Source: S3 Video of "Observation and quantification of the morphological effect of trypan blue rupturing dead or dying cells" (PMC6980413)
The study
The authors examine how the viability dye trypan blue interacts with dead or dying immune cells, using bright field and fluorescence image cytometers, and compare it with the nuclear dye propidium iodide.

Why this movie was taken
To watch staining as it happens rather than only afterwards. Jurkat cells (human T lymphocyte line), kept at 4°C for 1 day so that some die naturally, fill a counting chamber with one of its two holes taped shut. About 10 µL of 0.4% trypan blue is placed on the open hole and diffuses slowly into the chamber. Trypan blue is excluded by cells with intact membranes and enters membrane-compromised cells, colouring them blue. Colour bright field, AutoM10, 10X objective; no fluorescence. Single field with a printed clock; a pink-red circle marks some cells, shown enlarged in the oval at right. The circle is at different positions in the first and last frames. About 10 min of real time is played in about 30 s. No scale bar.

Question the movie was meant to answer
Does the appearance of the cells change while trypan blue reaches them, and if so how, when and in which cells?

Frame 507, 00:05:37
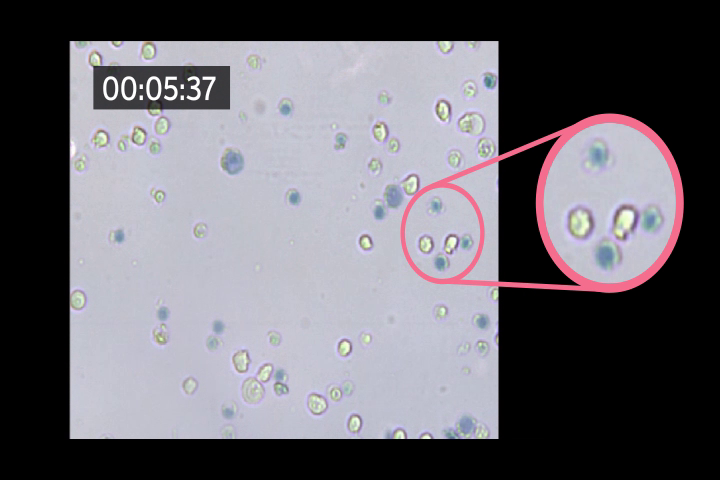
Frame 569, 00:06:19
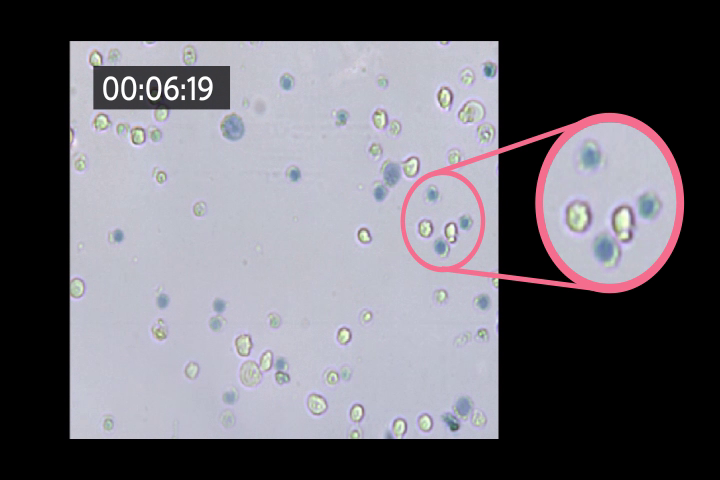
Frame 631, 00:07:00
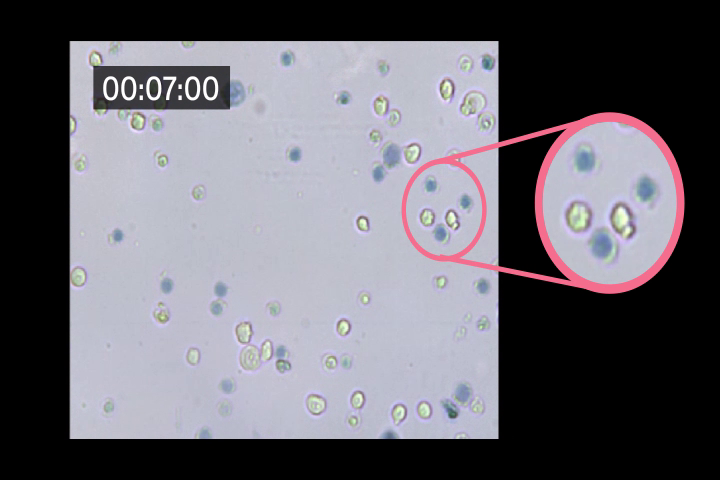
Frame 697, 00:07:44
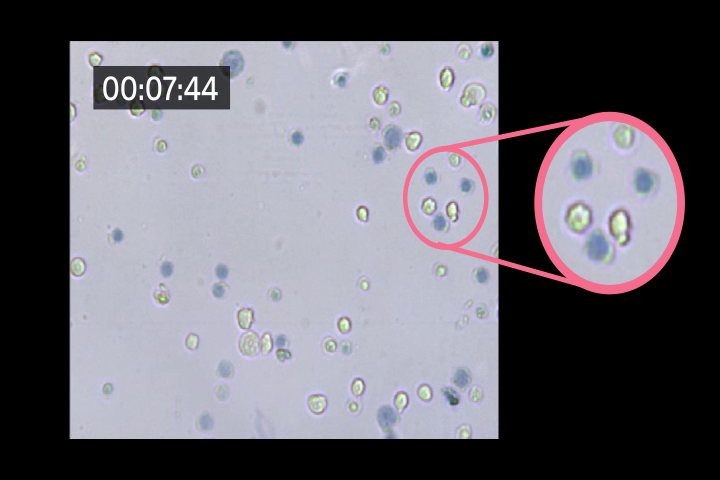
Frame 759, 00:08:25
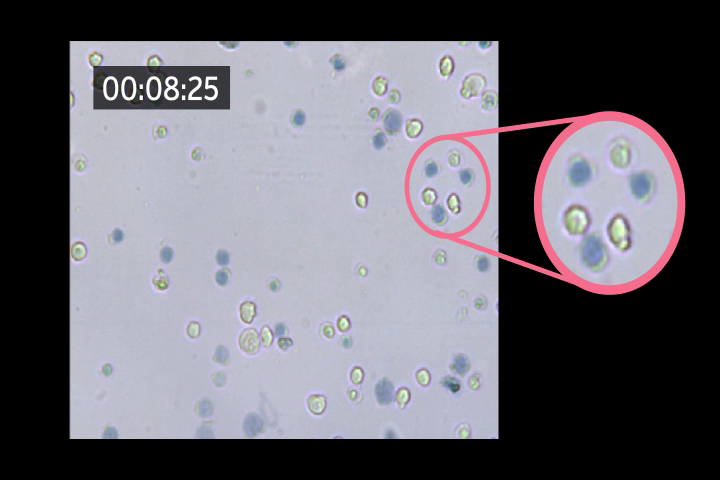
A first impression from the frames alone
Broad, pale stained bodies are concentrated upstream, where cells had probably met more dye for longer. At 09:59 most broad, pale stained bodies lie in the lower part of the field. The small stained cells farther along the drift, including the stacked pair and two isolated cells, are still compact and darker. One cell at the lower left edge enters fairly dark at about 08:25 and is clearly broader and paler by 09:44-09:59. That looks quicker than the 3-4 min taken by the circled cells. If the dye source lies on that side, which the early bluish background there suggests, one field holds a natural dose or exposure-time series. Stage of breakdown that follows position better than time would bear on whether trypan blue drives the change. Inlet position, stain history and cell age at each place are not known, so this is inference.

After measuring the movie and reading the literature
Swollen stained cells drifted in, not a dose series
Five of the six clearly broad blue-stained cells near the lower edge were already swollen when they drifted into view, and the dye is almost equally strong across the picture, so this movie does not show cells breaking down in order of dose or faster at that edge.

The proposal was that dead cells along the drift form a natural dose series: broken-down, pale bodies upstream, compact ones farther along, with faster breakdown where dye is strongest. The tests that would decide this, dye-free medium and swapped holes, were not filmed, and the one speed test possible came out against it.

The spatial contrast is partly there but fragile. At 09:59, six or seven of eleven lower stained cells are broad against one of eleven above. Yet size ranks do not differ (p 0.29-0.36) and the result depends on the size cut. Density falls clearly towards the lower edge (rho -0.83 to -0.86), but two opposite stages produce this: swollen ghosts, and small cells just beginning to stain.

The key point is history. Contents drift upwards, and five of the six lower cells broad by both outlines were broad when first seen. Only one, s, swelled substantially in view. Two broad stained bodies were in view at time zero.

Speed does not favour the lower edge. The lower-left cell named as fast grows about 4% once wholly in frame and does not pale; it was clipped by the edge before. Cell s gained 60% in two minutes, while the circled cell far along the drift gained 74%. Over 21 cells growth is unrelated to position (rho -0.32, p=0.15).

Nor is there much dose range. Background absorbance rose by 0.055-0.057 in every band. A 6-7 mOD bluer lower edge is constant, absent from the propidium iodide movie, but nearly as large at the start of the heat-killed one, so it may not be dye.

The best account is transport of cells that broke down before entering view. That they had met dye earlier near the inlet, which lies beside the imaged area, is plausible but not seen. S1, with a real gradient, agrees: diffuse fraction rises with local dye, though dose and time cannot be separated. Heat-killed cells agree only partly: three of five kept their size, two enlarged 36-37%, while the paper reports under 1 um change. The dye-free movie was not a discriminating control for size.

The paper already describes dye sweeping S1 from bottom to top and relates differing rupture times to diffusion; its opened figures plot nothing against position. What is left is a modest clustering, probably made by drift, and no test of whether trypan blue drives the change.

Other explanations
1. Small numbers or choice of size cut (about 20%): rank test p=0.29-0.36. Against: 6-7 of 11 against 1 of 11 at 220 px in the expected direction.
2. Cells already swollen or fragile whatever the dye (about 12%): a large unstained ghost is at the top in frame 1. I tried S4 as a dye-free check: the largest 15% of bodies are no commoner low (1/9 against 3/15 at f897), but the same outline misses the contrast in this movie too (2/9 against 2/16), so that absence proves nothing.
3. Focus or height (about 3%): possible for pale s, t, u. s keeps near-constant total absorption (18.7->20.5), which defocus could also give.
Separately, edge clipping accounts for the reported broadening of cell r (1 cell; about 90%).

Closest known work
Nearest opened: PMC6980413 itself. Same: dead cells stain, swell and turn diffuse, and differing times are put down to TB diffusion. Differs: no spatial or dye measurement. What is left as new is only a per-cell check of S3 (mostly negative) and a count against local dye in S1.
PMC8769294 (opened at passages): trypan blue per Jurkat cell by absorbance; says staining is dynamic, dead cells may take in more dye with time, and volume may change; no gradient or time-lapse in the passages read.
PMC3167804 (abstract only): dye entry through toxin pores; different question. The authors' earlier paper (their ref 13) was searched for and not found in the open collection.

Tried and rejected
Automatic detection with forward linking missed several lower bodies (n=20, area against y rho -0.10), so it was replaced by hand-seeded back-tracking; that first result also went against the gradient. Onset alignment dropped: onset off screen, or contaminated by neighbours and the drawn circle. Growth values of m, o, v unreliable. First growth script failed on missing even frames. First S1 count took the drawn lines as cells; redone with them masked. S6 areas: one cell split and one merged late and were not used. Whole-body outline of S4, S6 and S3 does not separate broad stained bodies from halos, so is no control.

